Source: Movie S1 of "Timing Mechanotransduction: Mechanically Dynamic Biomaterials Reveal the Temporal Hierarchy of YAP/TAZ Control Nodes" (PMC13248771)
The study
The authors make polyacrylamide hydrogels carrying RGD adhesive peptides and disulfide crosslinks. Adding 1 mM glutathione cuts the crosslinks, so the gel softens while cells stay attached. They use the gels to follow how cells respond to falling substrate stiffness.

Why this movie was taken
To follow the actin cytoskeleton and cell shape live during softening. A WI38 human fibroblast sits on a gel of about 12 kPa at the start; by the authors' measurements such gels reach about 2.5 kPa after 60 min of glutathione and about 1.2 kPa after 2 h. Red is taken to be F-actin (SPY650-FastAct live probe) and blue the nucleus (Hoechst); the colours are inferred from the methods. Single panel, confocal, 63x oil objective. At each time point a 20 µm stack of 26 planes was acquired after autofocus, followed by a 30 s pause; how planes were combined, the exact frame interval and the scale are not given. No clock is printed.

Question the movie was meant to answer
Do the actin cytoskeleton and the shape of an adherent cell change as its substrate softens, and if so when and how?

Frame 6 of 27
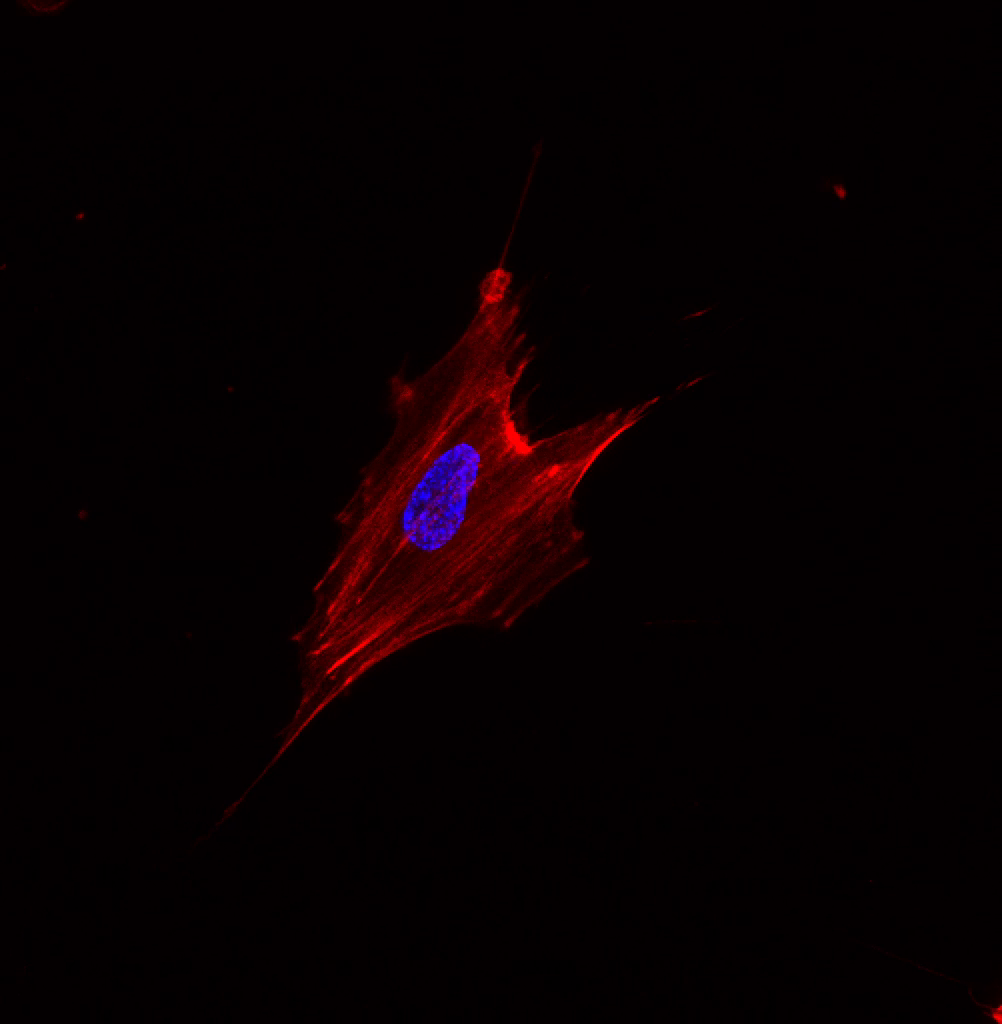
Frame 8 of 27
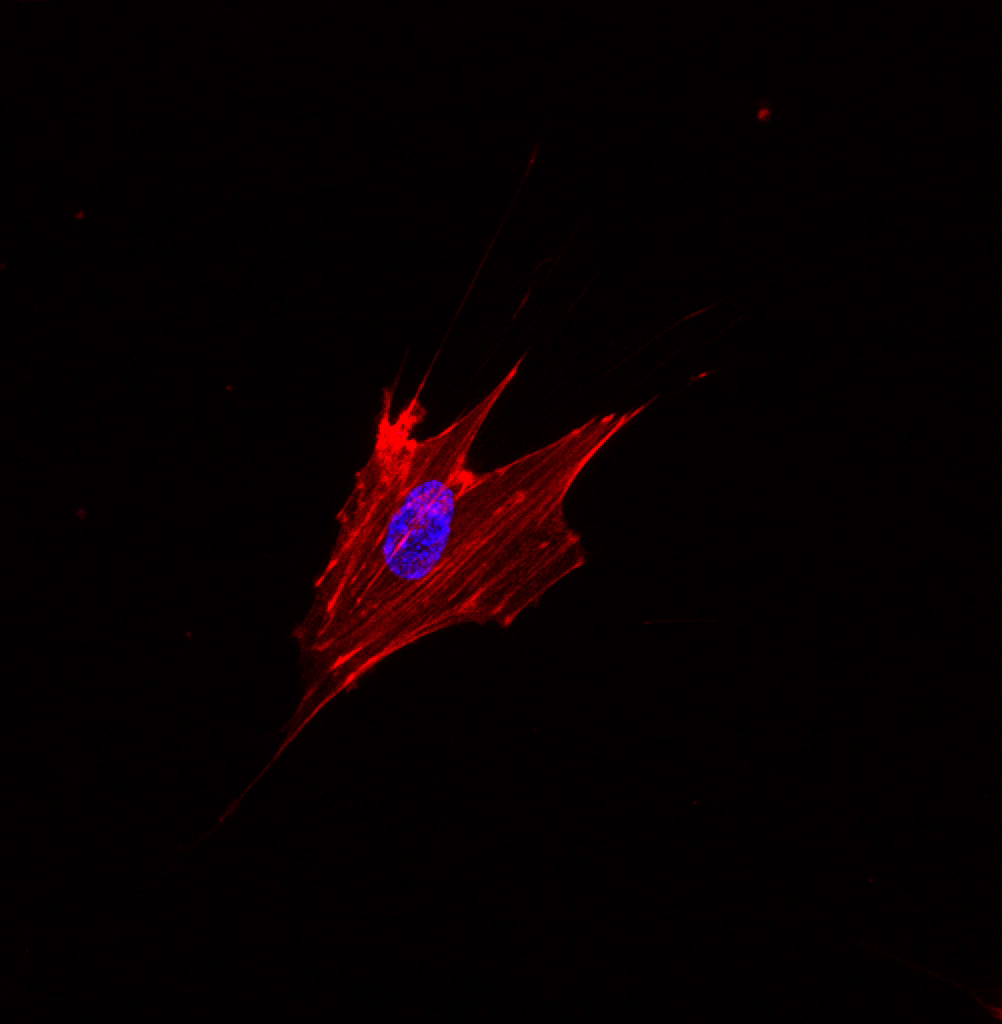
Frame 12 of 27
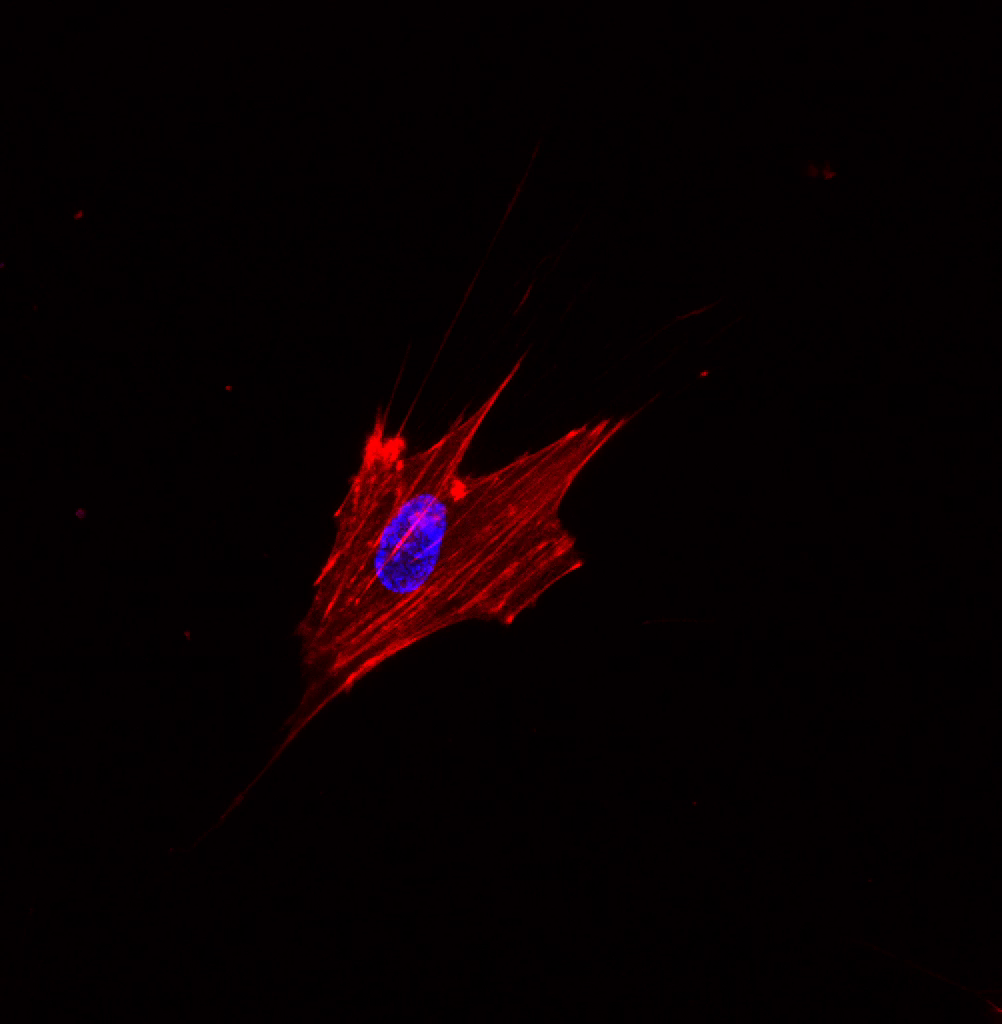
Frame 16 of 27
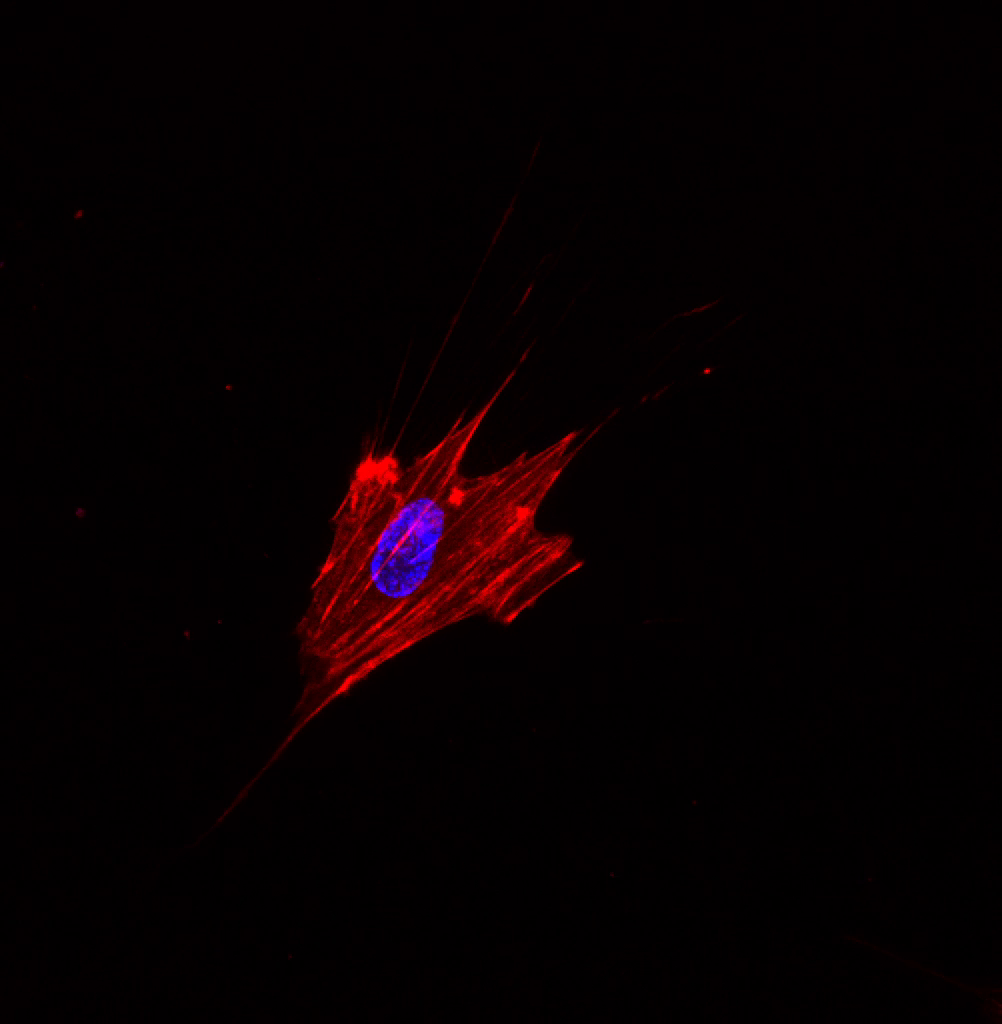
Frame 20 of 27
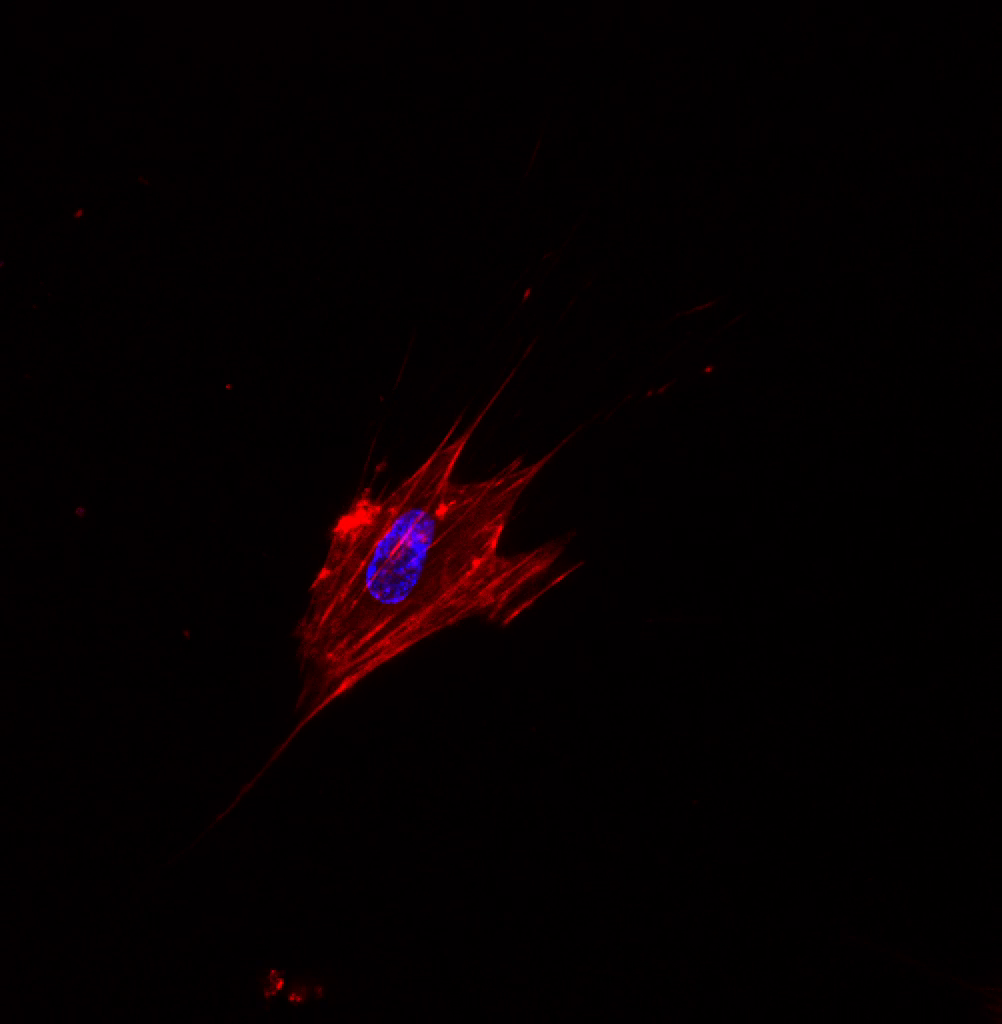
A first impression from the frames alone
Gradual softening gives an episodic response: abrupt recoils, a hold, slow slippage, then another abrupt loss. Seen: the notch caves in within one interval (frame 6), the lobe recoils by frame 8, the outline holds around frames 9-13, the outer corner slips over frames 14-22, and the inner spike goes at frame 26. Inference: anchors may share load, so failure of some overloads neighbours until a new balance is reached. The authors measured falling bulk stiffness, but this cell does not follow with a smooth shape change. Averages over many cells could hide such steps and make the response look graded.

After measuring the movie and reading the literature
Softening gel: cell collapses, pauses, then shrinks
As its gel was softened, one filmed fibroblast lost over a quarter of its starting area in three frames, nearly stopped shrinking for several frames, then drew in steadily, but the only other cell filmed through its retraction shrank in a single accelerating sweep with no pause.

First, what cannot be settled: this movie has no force or adhesion marker, no clock and no constant-stiffness control, and the only other cell filmed through its retraction does not show the pause. The claim is therefore about 1 of 2 cells.

A spread fibroblast holds its shape by pulling on many anchors. If the gel softens smoothly, does the cell shrink smoothly? This one did not, though less dramatically than first described. After registering frames to fixed debris I measured the actin footprint at four thresholds. The cell shrinks slowly for five frames, loses 14.7, 6.5 and 8.7% of its initial area at frames 6, 7 and 8, only 0.3-1.0% per frame over frames 9-13, then 1-4% per frame, ending near 28%. The nucleus, a separate channel, drops 18% in area at frame 6, sits on a plateau over frames 8-16, then declines. The collapse is confined to the broad end and is caught over three frames, which argues against a missing time interval. 'Abrupt' can mean only 'within a frame'.

Three things went against the first reading. The hold is partial: the lobe's outer side keeps creeping. The loss at frame 26 removes 2.7% of initial area, less than frames 21 and 22 of the 'slow' phase, so it is a local event and not a second collapse. And the outer corner's withdrawal leaves tip remnants on the gel, which move about 15 px outward while fixed debris moves 1-2 px; the body retreats on tethers. Relaxation of tension is a plausible inference from this, not a measurement.

Load sharing is untested. Independent anchors of unequal strength would also fail in sequence, and the tracked tip gives no sign of extra pull after the first loss, though it is a weak probe. S3 shows one accelerating sweep; S2 ends too early. Fixed-cell controls reportedly show no shape effect of glutathione itself, but light damage and spontaneous retraction are not excluded in this movie.

The authors report stretched cells, then 'sudden and collective' loss of peripheral adhesions with dramatic rounding, citing this movie, and plot shape at three time points. The pause is not described in what I read. The nearest paper, PMC5550483, already shows asynchronous contact loss, pinned survivors and rapid shape change on their release as a gel softens, ascribed to stochastic detachment. What remains new is an unreported mid-retraction near-hold in one cell. Timestamped footprints of tens of cells, with traction imaging, would decide whether it is general.

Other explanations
1) Independent stochastic or strength-ordered detachment without load transfer: 0.50 (counted inside the 0.70 above). For: gives the same sequence; PMC5550483 invokes stochastic detachment and pinned contacts. Against: neighbouring losses cluster at frames 6-8, which load sharing would also give. 
2) Ordinary fibroblast edge retraction not caused by softening: 0.12. For: no control movie. Against: the paper states GSH leaves cell shape unchanged on glass and non-degradable gel (fixed cells, Fig. S3 caption); the cell shrinks to about 28% of its area without re-spreading. 
3) Light damage from repeated z-stacks: 0.10. For: many planes per time point, no unsoftened imaging control. Against: nothing decisive here. 
4) Time gap or irregular interval between frames 5 and 6: 0.05. For: no clock, autofocus loop. Against: debris drift does not jump, the collapse is local, and frames 6, 7 and 8 catch it in progress. It would not explain the near-hold's regional differences. 
5) Focus, bleaching or threshold artefact: 0.03. For: debris and cell brightness vary. Against: four thresholds and the nuclear channel agree.

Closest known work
Nearest: PMC5550483 (opened): C2C12 myoblasts with LifeAct-GFP on host-guest gels softened in situ from 11 to 4 kPa. Same: lag, asynchronous loss of contacts, some contacts pinned after others detach, rapid shape change when these release, differences in timing attributed to stochastic bond detachment under softening. Different: projected area falls monotonically to a plateau; no collapse, pause and second decline in the passages read. What is left as new: a mid-retraction near-hold with a matching nuclear plateau, in one fibroblast. 
PMC10165398 (opened in passages): Accutase on HeLa; partial de-adhesion triggers contractile rounding that promotes further adhesion loss, leaving retraction fibres; gradual averaged area; fibre tips slip there. 
PMC4157833 (opened in passages): trypsin de-adhesion of NIH 3T3 on polyacrylamide; sigmoidal area curves, model with force-dependent bond breakage; no softening, no hold. 
Not opened, search openings only: PMC3396623 (light-softened gels), PMC10643452 (load-sharing failure theory).

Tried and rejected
Rejected: frame 26 as a second collapse. Rejected: drift, threshold and brightness as the source of the frame 6-8 step. Rejected: S3 as a repeat of the hold. Unusable: first tracking of tip spots from wrong seed coordinates, redone from detected spots; S2 adhesion-row shifts by phase correlation, contaminated by whole-field drift; nuclear segmentation in S3 frames 1-2 and several S2 frames. Ten searches found no paper reporting a collapse, hold and second decline on softening gels; the search covers titles and abstracts of open papers only, so this is weak evidence of absence.

